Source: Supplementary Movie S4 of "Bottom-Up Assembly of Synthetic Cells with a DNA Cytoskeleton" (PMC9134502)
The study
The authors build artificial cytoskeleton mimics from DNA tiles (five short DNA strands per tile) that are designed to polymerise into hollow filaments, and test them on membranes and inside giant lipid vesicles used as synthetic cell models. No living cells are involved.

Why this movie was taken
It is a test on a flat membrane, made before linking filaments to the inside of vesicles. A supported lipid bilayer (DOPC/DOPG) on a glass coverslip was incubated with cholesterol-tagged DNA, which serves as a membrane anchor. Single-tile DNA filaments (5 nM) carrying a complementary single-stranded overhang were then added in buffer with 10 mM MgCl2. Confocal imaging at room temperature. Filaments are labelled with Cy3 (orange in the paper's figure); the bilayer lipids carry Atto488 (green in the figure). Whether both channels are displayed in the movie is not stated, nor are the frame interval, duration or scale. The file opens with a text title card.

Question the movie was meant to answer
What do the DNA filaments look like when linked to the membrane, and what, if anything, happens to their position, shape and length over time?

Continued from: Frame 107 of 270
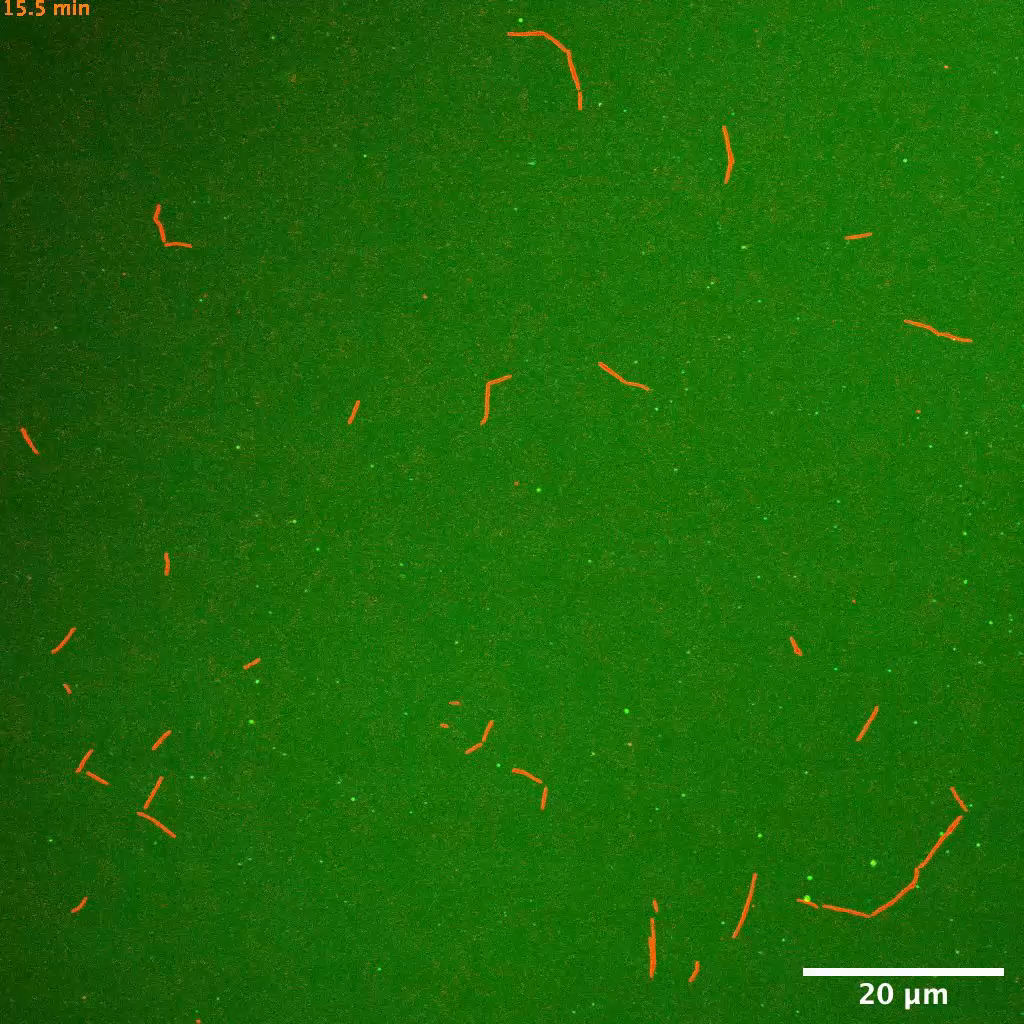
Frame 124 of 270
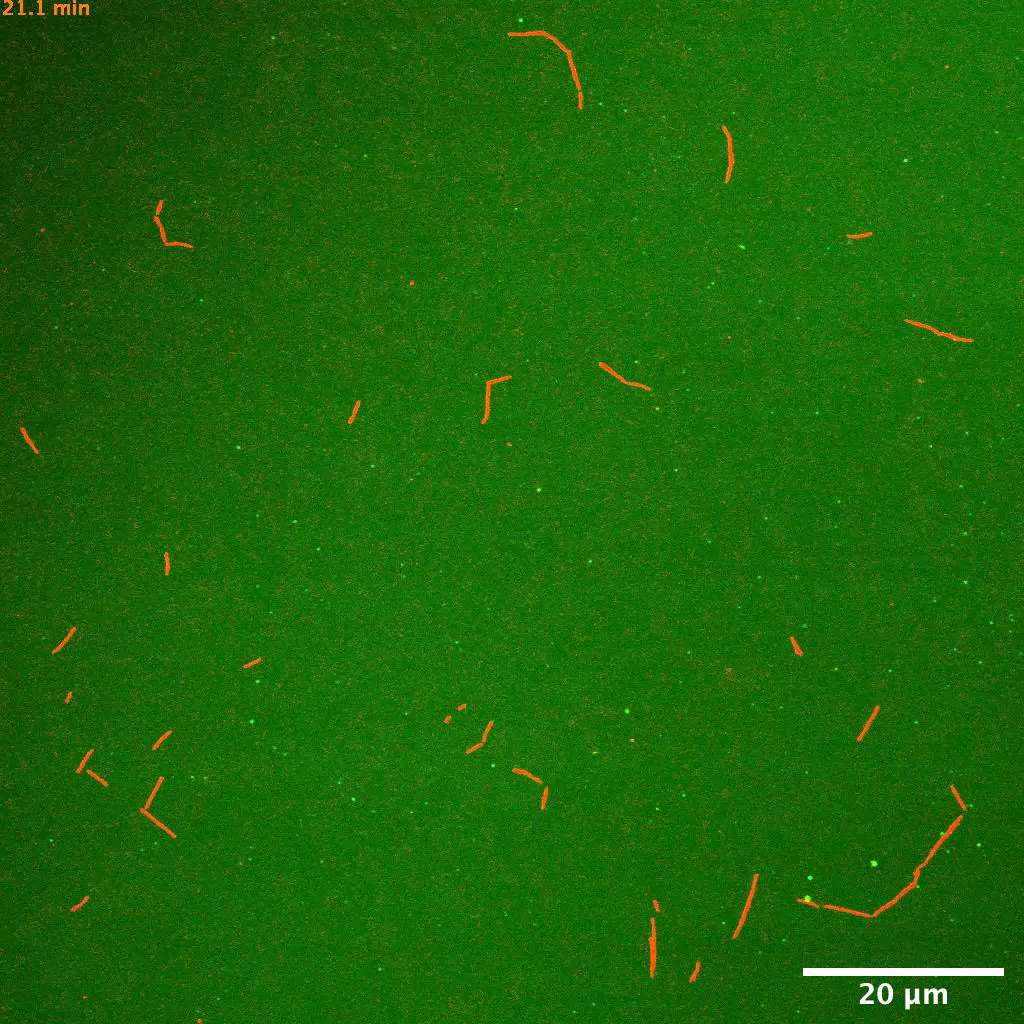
The smallest fragments still wander over these 5.6 minutes (clock 21.1 min), but more slowly than at the start, while one held filament changes shape abruptly. The two sub-micrometre fragments rotate and end less than 1 µm from where they began, and the short rod turns by more than 50 degrees and shifts about 0.9 µm. Their typical 20-second step is now about 0.2-0.3 µm, against 0.3-0.45 µm in the first minutes, so gradual sticking to the bilayer or glass is likely.

A gently curved filament of about 5 µm, whose tip had lain a few tenths of a micrometre from a neighbouring rod, straightens within one 20-second step at about 18.9 min. Its tip moves roughly 0.4 µm and closes the gap with the rod, and it stays straight. Release of a stuck anchor near the tip, letting stored bending relax, would explain this; capture by the neighbour's end is the alternative.

The fragment that docked end-on earlier remains joined without a gap, and flexes smoothly with its filament. On the roughly 6 µm L-shaped filament, the short end segment tilts and its joint narrows by about 21 min, so that joint may be weak. The 3.5 µm piece remains whole, and isolated rods show no clear growth or shortening.

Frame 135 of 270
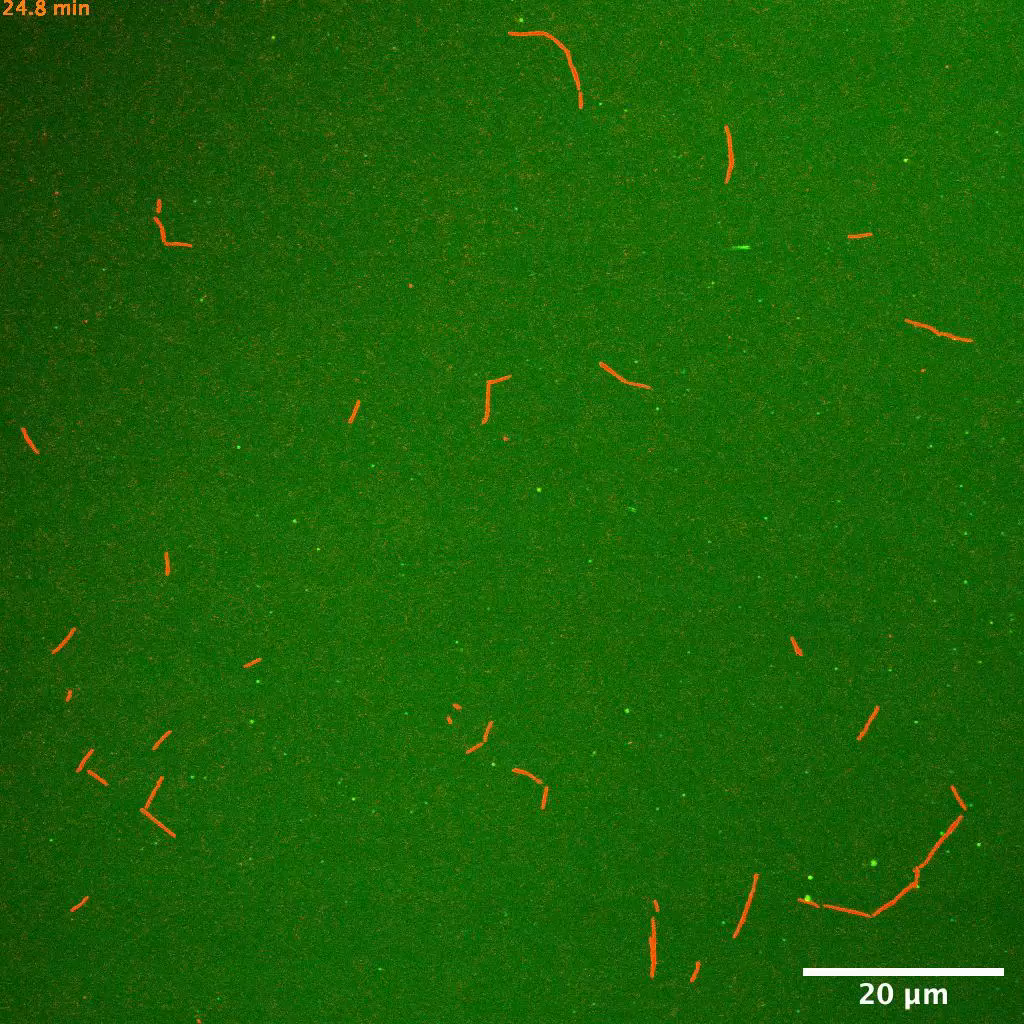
The mobile pieces become still more confined over these 3.7 minutes (clock 24.8 min), while one filament comes apart at a joint. The two sub-micrometre fragments turn again, yet each ends within about 0.5 µm of its start, and the short rod hardly moves. Their typical 20-second steps are now about 0.07-0.24 µm, clearly below the first minutes, whereas one small Cy3 speck still travels about 1 µm. A general stiffening of the membrane should have slowed the speck as strongly, so anchors sticking one by one fit better. Another speck stays within about 0.3 µm, which also points to local sticking.

On the L-shaped filament about 6 µm long, the 1 µm end segment whose joint had narrowed separates from its still shaft. A clear gap is resolved from about 23 min and reaches roughly 0.4 µm, with the segment standing upright. This favours a weak joint that has broken, or two touching pieces that have drifted apart, though a dim link could remain. Spontaneous scission of tile nanotubes is known in other work [PMC5645730].

The other filaments keep their positions, corners and lengths, and the pieces joined earlier remain whole. The Atto488-lipid strand lengthens again at its earlier spot, as a tethered tubule would.

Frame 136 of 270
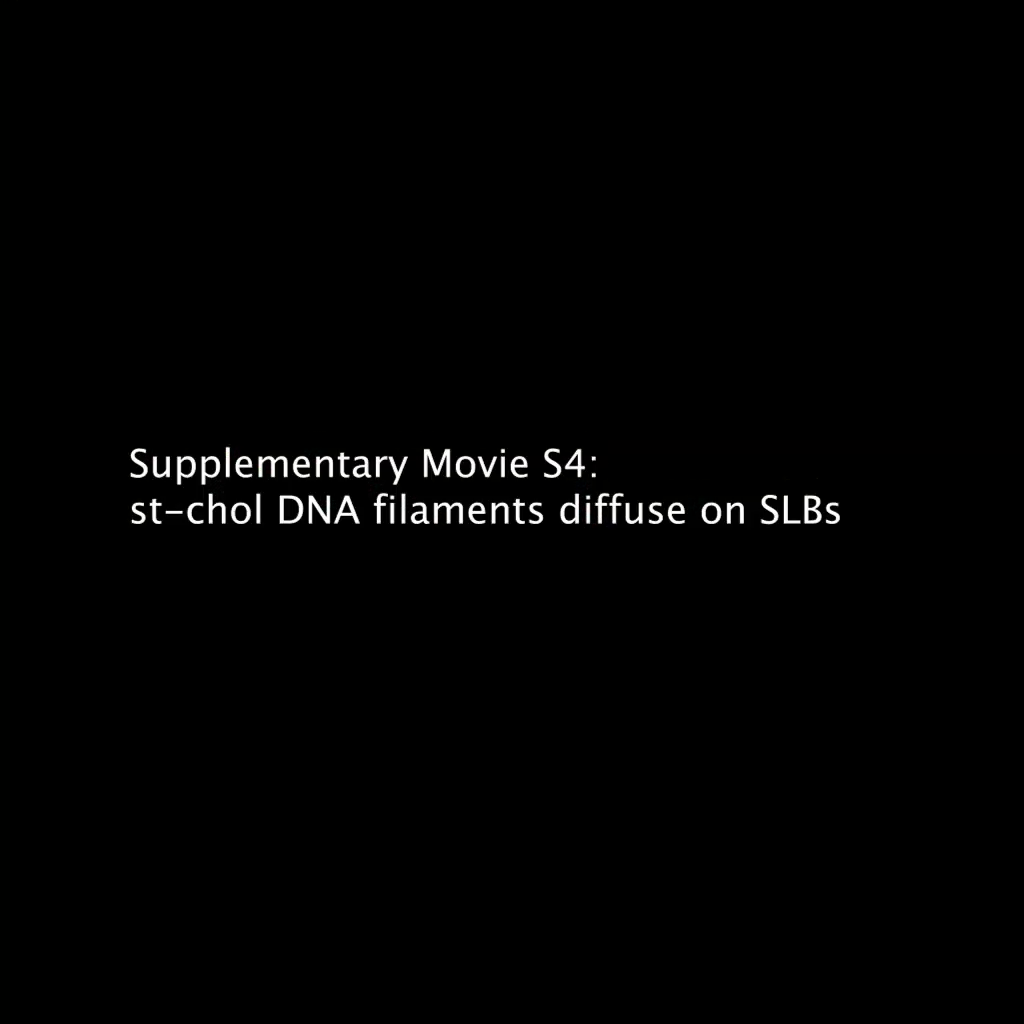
The filaments cannot be followed across this step, because the same title card has returned; their disappearance is an edit, not detachment or depolymerisation. The card falls exactly halfway through the file, so the recording probably ended at 24.8 minutes and may now replay. If the clock restarts, later frames should not count as new behaviour or as a reset of the system.

The card's claim that filaments "diffuse" is therefore only partly borne out so far. The shortest pieces turned and wandered about one to five micrometres, slowing as they went, while most filaments longer than about 2 µm stayed in place. Fluid cholesterol anchors with progressive sticking to the bilayer or glass remain the likely explanation. Isolated filaments kept their length, so tile exchange was not visible. Lengths changed only where ends met or parted: three pairs appeared to join end to end, two further pairs of held rods closed their gaps at an angle, and one end segment separated.

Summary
Cy3 DNA filaments pair through overhangs with cholesterol-anchored DNA and lie flat on a continuous Atto488 bilayer. Many anchors hold each filament, while lipid fluidity could let it move. At 0.0 min they were already bound, mostly 1-6 µm long, with sharp corners and one chain over 20 µm. In the first minutes the shortest pieces slid and turned without a shared direction, and some turns reversed, as thermal motion would give. Between 1.7 and 2.6 min two short pairs met end to end and stayed as single pieces. A third fragment, first lying across a filament's tip, lifted off, turned and docked end-on at about 14.2 min. Two further pairs of nearly fixed rods closed their gaps at an angle, at about 6 and 18.9 min, the second when a curved filament suddenly straightened. One end segment separated from an L-shaped filament by about 23 min. Over the run the three mobile pieces moved about 5, 1 and 4 µm but slowed, and a fourth stopped by about 3 min; rods above 2 µm mostly stayed put. The recording ends at 24.8 min; after the title card the same sequence replays.

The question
Partly answered. The linked filaments are sparse, unbundled and sharp along their length, either straight or kinked (frames 60-62). Position changes mainly for the shortest pieces and specks, which diffuse in the membrane plane (frames 60-135), with steps that shrink over time. Most filaments above about 2 µm stay within a few tenths of a micrometre, so the title's "diffuse" does not describe them well. Shape changes little, except where one curved filament straightens (frames 116-117) and where pieces join or part. Isolated filaments keep their length; three end-to-end joinings (frames 65-68 and 103-104) and one separation (frames 122-135) are the visible length changes. The movie lacks an anchor-free control, so it cannot prove that cholesterol linkage causes the binding or the motion.

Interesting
1. Filaments seem to stick progressively. Rods of 2-3 µm hardly moved, more than drag should give; a 1.3 µm fragment turned freely and then froze; and the mobile pieces' steps fell by about half to three-quarters, while a small speck kept diffusing (fairly sure of the slowing, moderately sure of sticking). Photobleaching recovery of lipid and anchors over time, with varied magnesium or anchor density, would separate drag from pinning.

2. Filaments join end to end on the membrane. Three contacts became single pieces and lasted to the end, one for 22 minutes, as sticky ends held in a plane would allow (fairly sure; shared pinning could mimic it). Two-colour filaments would reveal true joints, and capped ends should abolish them.

3. Kinks may be joints rather than damage. Two held rods met at a corner and stayed there, so joining can make kinks; an L-shaped filament later came apart at its bend, so some joints are weak (moderately sure). Atomic force or super-resolution microscopy could show whether tiles bridge the corners, and capped ends or ligated tiles would separate joining from breakage.

